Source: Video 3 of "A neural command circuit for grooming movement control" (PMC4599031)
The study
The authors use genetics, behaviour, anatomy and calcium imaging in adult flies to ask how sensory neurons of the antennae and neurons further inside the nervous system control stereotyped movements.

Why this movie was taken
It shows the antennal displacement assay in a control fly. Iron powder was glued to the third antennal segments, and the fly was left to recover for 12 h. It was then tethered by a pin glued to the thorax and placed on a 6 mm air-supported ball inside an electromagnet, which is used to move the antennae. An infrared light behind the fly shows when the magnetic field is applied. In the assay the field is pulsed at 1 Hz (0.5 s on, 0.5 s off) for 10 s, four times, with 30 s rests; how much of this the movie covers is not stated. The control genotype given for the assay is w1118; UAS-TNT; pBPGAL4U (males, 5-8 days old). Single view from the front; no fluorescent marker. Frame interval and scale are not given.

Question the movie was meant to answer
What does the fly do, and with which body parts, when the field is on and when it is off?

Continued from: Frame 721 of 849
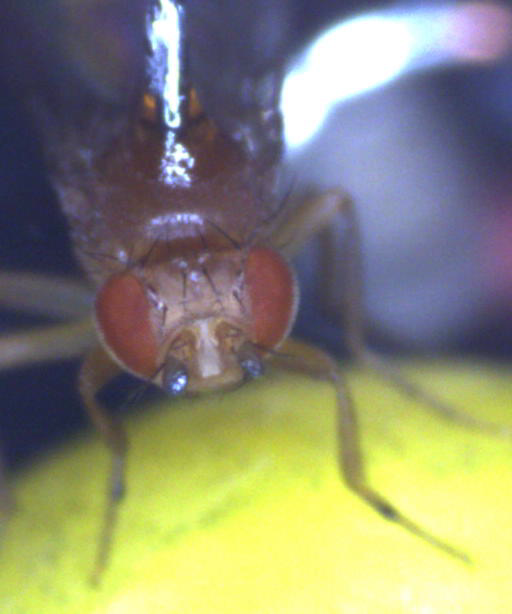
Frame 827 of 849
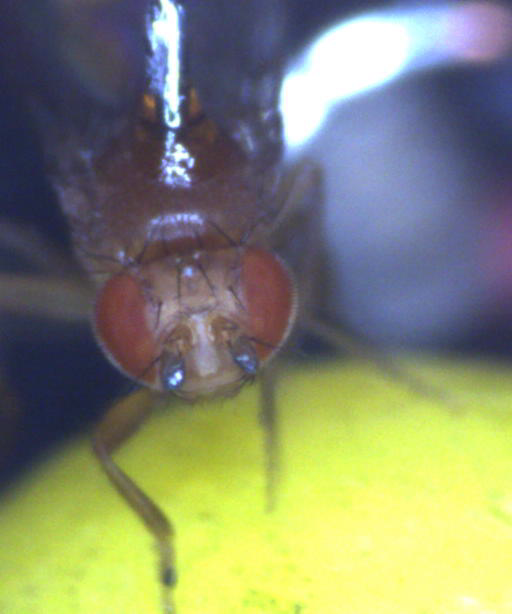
The fly now walks through nearly the whole stretch, with a short hold near the end when legs and ball are almost still. The forelegs take turns: one swings while the other stays planted on the ball, and then they change roles. The left middle leg also reaches forward, lifts clear of the ball and folds back, while new ball marks keep appearing. Leg motor circuits in the ventral nerve cord are therefore probably alternating left and right steps; known fly gaits would predict a tripod, but too few legs are visible to establish one, and the step timing looks uneven.

The field is off, and the third segments hold much the same spacing. The head stays nearly level, and neither foreleg reaches an antenna or rubs the other. With no renewed antennal pull, descending control seems to have settled back into walking, as before stimulation. That supports the magnet's role in recruiting grooming, although spontaneous changes of behaviour could contribute.

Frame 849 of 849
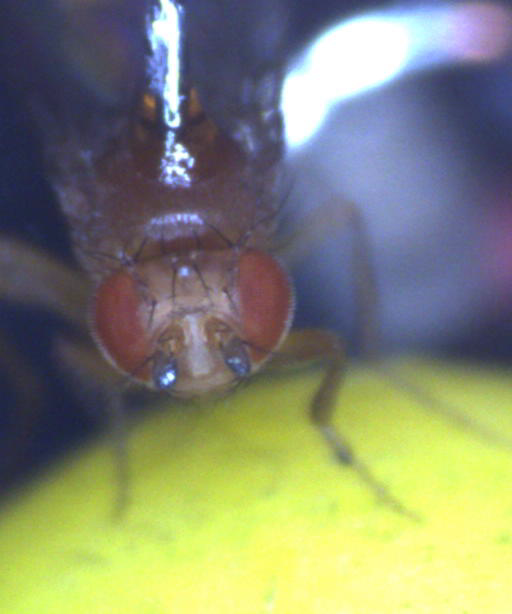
The fly is still walking when the movie ends, with no return to grooming. Its forelegs keep exchanging roles: the left swings forward and takes a foothold, the right then swings while the left draws back toward the body in stance, and the left swings again. At the last moment the left is sharply planted as the right blurs. The visible middle legs also change position and the ball's marks keep moving. Leg motor circuits are probably still alternating the two sides, though their rate and any tripod remain uncertain.

The field stays off, the third segments hold their angle, and the head remains level. No second pulse train has been seen. Overall, this control fly walked before and after stimulation and began antennal grooming within the first pulse. Short leg rubs appeared between the early sweeps, and longer rubbing followed and outlasted the pulses. This fits Johnston's organ input starting grooming that internal circuits then sustain, but the movie does not identify the neurons.

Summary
Magnetic pull swings the iron-coated third antennal segments toward each other and probably excites Johnston's organ neurons in the second segment. Brain circuits could then recruit neck and foreleg motor programs through descending neurons, though the movie shows only the behaviour. Times are frame numbers. If the pulses run at the stated 1 Hz, one second is about 35 frames.

The fly walks and then stands still before the field (1-119). Within about four frames of the first pulse its right foreleg lifts, and antennal sweeping follows through pulses two to four (125-245), broken by short leg rubs. The second bout begins just before its pulse (155). The fly rubs its forelegs through pulses five and six (247-313), walks briefly (319-333), and sweeps again from pulse seven (337). Sweeping and rubbing alternate through pulse ten and a field-on period of twice the normal length that ends near 509. Sweeping, then rubbing, continue without field until about 703, over five seconds. The fly then walks to the end. The middle legs mostly stay planted during grooming, so walking is probably held off while the forelegs are used.

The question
With the field on, the third segments swing inward (123, 193, 263, 299, 439), the head rolls and bows, and the forelegs rise to the antennae. A fly not already grooming responds within about five frames of onset (125, 337). During leg rubbing it may carry on rubbing (299-313) or hold its pose (263-275). With the field off, sweeping often continues (175-187), restarts (155, 391), or gives way to rubbing (247, 427) or brief walking (319). Long after the pulses, walking returns (705-849). The body parts are antennae, neck and forelegs, with the middle legs as support. The field therefore seems to start grooming without setting each movement. Tarsal contact is rarely resolved, and one fly without a no-iron comparison cannot prove cause.

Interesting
1. Early sweeping bouts begin about once per pulse cycle, often four to nine frames after onset (125, 197, 235, 411), yet two begin with the field off (155, 391). Antennal input may be nudging an internal alternation of sweeping and rubbing, which in other work runs at about 0.3-0.6 Hz (PMC8694699). Confidence is moderate to low. Changing the pulse rate, with and without iron, would show whether bouts follow it.

2. Grooming long outlasts the pulses, and sweeping passes to rubbing with no pull (509-703). The rubbing legs also hold the same crossed pose with the field on (443-453) and off (563-575), so the pauses probably belong to the program itself. Persistence is clear; debris on leg bristles could help sustain it. One could vary train length, clean the legs, or silence Johnston's organ neurons after onset. Which neurons carry the signal is open: in immobilised flies JO-C/E but not JO-F neurons answered sustained antennal displacement, though both can evoke grooming (PMC7652415).

3. The head rolls opposite ways between sweeps (185, 203, 241). Neck motor circuits may bring each antenna in turn within foreleg reach. The coordination is visible, but which antenna is swept is uncertain. Loading one antenna, filming at high speed from two angles, and fixing the head would show whether roll predicts the target and aids contact.

